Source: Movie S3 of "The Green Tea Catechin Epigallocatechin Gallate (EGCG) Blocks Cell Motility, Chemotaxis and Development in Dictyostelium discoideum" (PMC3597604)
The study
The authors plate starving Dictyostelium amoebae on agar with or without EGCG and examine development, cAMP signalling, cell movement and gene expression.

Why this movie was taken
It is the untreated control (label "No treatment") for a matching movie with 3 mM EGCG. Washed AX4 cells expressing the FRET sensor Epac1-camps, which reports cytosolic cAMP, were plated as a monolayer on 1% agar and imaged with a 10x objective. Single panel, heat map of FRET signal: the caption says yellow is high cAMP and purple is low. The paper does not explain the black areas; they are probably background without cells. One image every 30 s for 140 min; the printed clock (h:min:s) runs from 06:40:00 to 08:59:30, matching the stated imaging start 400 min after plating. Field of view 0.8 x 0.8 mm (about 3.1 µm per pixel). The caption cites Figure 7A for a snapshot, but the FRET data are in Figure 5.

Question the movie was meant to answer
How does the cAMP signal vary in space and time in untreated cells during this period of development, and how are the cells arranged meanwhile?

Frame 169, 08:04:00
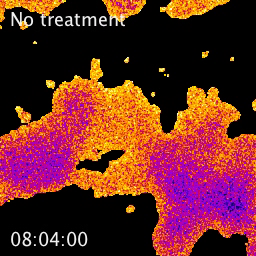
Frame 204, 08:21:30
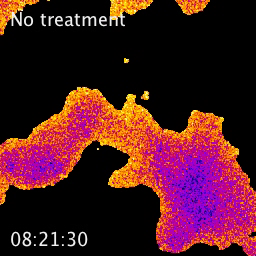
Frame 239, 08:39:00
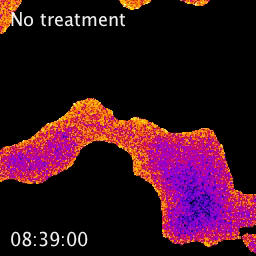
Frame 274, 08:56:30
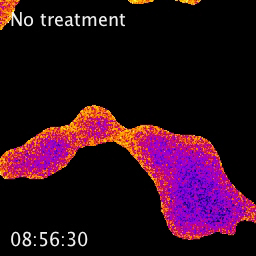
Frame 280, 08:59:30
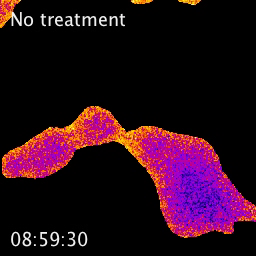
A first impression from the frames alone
Two rotors of the same handedness approach and become one, which mutual annihilation cannot explain. Notes from the frames: two points turn counterclockwise from about 08:08, move from about 150 to 100 µm apart, only one is clear by 08:49, and a ring spreads outward near 08:52–08:54. Established: spiral tips annihilate in pairs when they have opposite handedness, so two of the same sense should persist unless one leaves through an edge, meets an opposite partner or is overrun. Inference: contraction may push one tip off the margin, merge both into a multi-armed rotor, or tilt a three-dimensional scroll so that it looks like a ring from above.

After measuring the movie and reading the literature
Twin cAMP spirals vanish separately, without merging
In one clump of gathering slime-mould cells, two signalling spirals turning the same way circled side by side for over 35 minutes and drew closer, but they did not fuse: one suddenly slid towards a side arm, a few minutes later the other was lost near the clump's edge, and the clump then pulsed as spreading rings.

This is one event in one aggregate of the only untreated FRET movie; its cause could not be tested.

Starving Dictyostelium amoebae relay cAMP pulses, and a broken pulse can curl into a rotating spiral that paces the cells around it. The first reader thought that two spirals of the same handedness in the right aggregate approached and became one. Like-handed spirals cannot cancel each other, so such a change needs another route.

The two spirals are real. Phase maps recovered from the heat map show two cores of the same sign, both turning counterclockwise. Over frames 176-248 they make 11.65 and 12.0 turns, at 3.09 and 3.00 min per turn. One core in each of two boxes holds in 82-100% of frames across five processing variants and 98% in 30 noise-added copies. They move from about 183 to 100 µm apart while the aggregate contracts.

They do not merge: 0 of 5 variants and 0 of 30 copies show fusion. From frame 250 the lower core moves right and separation rises from 93 to 176 µm. It moves at 16-52 µm/min, against about 10 µm/min for crawling cells in the paper's Figure 7, so a shift of the wave pattern is likelier than transport. The path is interrupted by short-lived opposite pairs, and the arm it enters meets the picture edge, so its final fate is unseen.

The reader missed the second act. The upper core is lost at frames 262-266, with an opposite-handed singularity beside it in 5 of 5 variants and 30 of 30 copies. That partner lies near the left margin, but its origin is uncertain. The ring at 08:52-08:54 follows and is visible without phase analysis. Against a tidy count, the total charge including margins was +2 in only 44 of 72 earlier frames; the sequence two, one, none refers to the tracked cores.

Thus 'edge exit' and 'opposite partner' each describe one step, fusion is rejected, and a three-dimensional scroll cannot be tested. Simple overdrive is not favoured: periods differ by 3% and the slightly faster core went first.

The source paper reports spiral waves and the 6 to 3 min shortening but, in what I read, not the cores or their loss. Nearest is Ford et al. 2023, who followed a single core until it broke into a multi-armed wave. What remains new is the successive loss of two like-handed cores. EGCG-treated cells showed no comparable long-lived rotor, a partial comparison. Replicates with optical sections would test whether spacing triggers expulsion.

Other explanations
1) Fusion into a two-armed rotor: 0.04. Against: 0/5 variants and 0/30 copies show +2 in the upper box; cores separate; no charge remains after.
2) Lower core annihilated inside the aggregate by an opposite tip, the right-hand charge being a different tip: 0.15. For: an opposite singularity lies on the path at f255-256, a separate positive lies in the arm at f249-252, and the right box briefly reads -1. Against: the narrow-band track is continuous from (201,188) to (208,232).
3) Tilting three-dimensional scroll seen as a ring: 0.1. For: a 10x image projects depth. Against: lateral move of the lower core; negative partner at the upper core's loss. No z data, so not excludable.
4) Artefact: 0.05 for the two rotors, 0.2 for exact exit routes. Against: five variants, 30 copies, truncation. For: masked smoothing makes phase unreliable near the margin, and marginal singularities are common.
5) Overdrive by a faster neighbour: 0.1. Against: near-equal periods, faster core left first.

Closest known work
Nearest: PMC10027319 (Ford et al., eLife 2023; passages opened) tracks the phase singularity of a Dictyostelium spiral; after contraction it becomes unstable and breaks up, ending as a three-armed spiral without a central singularity. Same: a rotor of about 3 min lost after contraction. Different: one core, patchy disintegration to a multi-armed wave. Left as new: two like-handed cores in one aggregate, lost one after the other, then rings.
PMC2699541 (opened): simulated monolayer; opposite-handed spirals annihilate and target waves can take over the site. Closest to the last step, but a model.
PMC6478855 (opened): tgrB1/tgrC1 mutant aggregates go from one to two to 4-5 arms; the opposite change, no core tracking in passages read.
PMC6345914 (opened): rotational waves in loose mounds, then top-to-bottom waves in tight mounds; cores not described in passages read.
PMC4938087 (opened): spiral centres vanish by entrainment to faster waves; here periods are nearly equal.
PMC10896354 (opened): cardiac models; close pairs that annihilated were always opposite-handed, and removal of single spirals at boundaries is named as a missing case.

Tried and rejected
Fusion: rejected (0/5, 0/30). Mutual annihilation of the two cores: rejected, same sign throughout. Filter end effect: rejected for cuts down to f271; at f268 the edge intrudes. Target wave plus noise: did not reproduce two unpaired positives. Overdrive: not supported. Whole-aggregate net charge as a clean 2-1-0 counter: dropped, too noisy at the margins; the claim rests on the two tracked cores. S4 is only a partial control, with dense noise singularities early on. Singularities after about f272 are unreliable (low amplitude, record end).

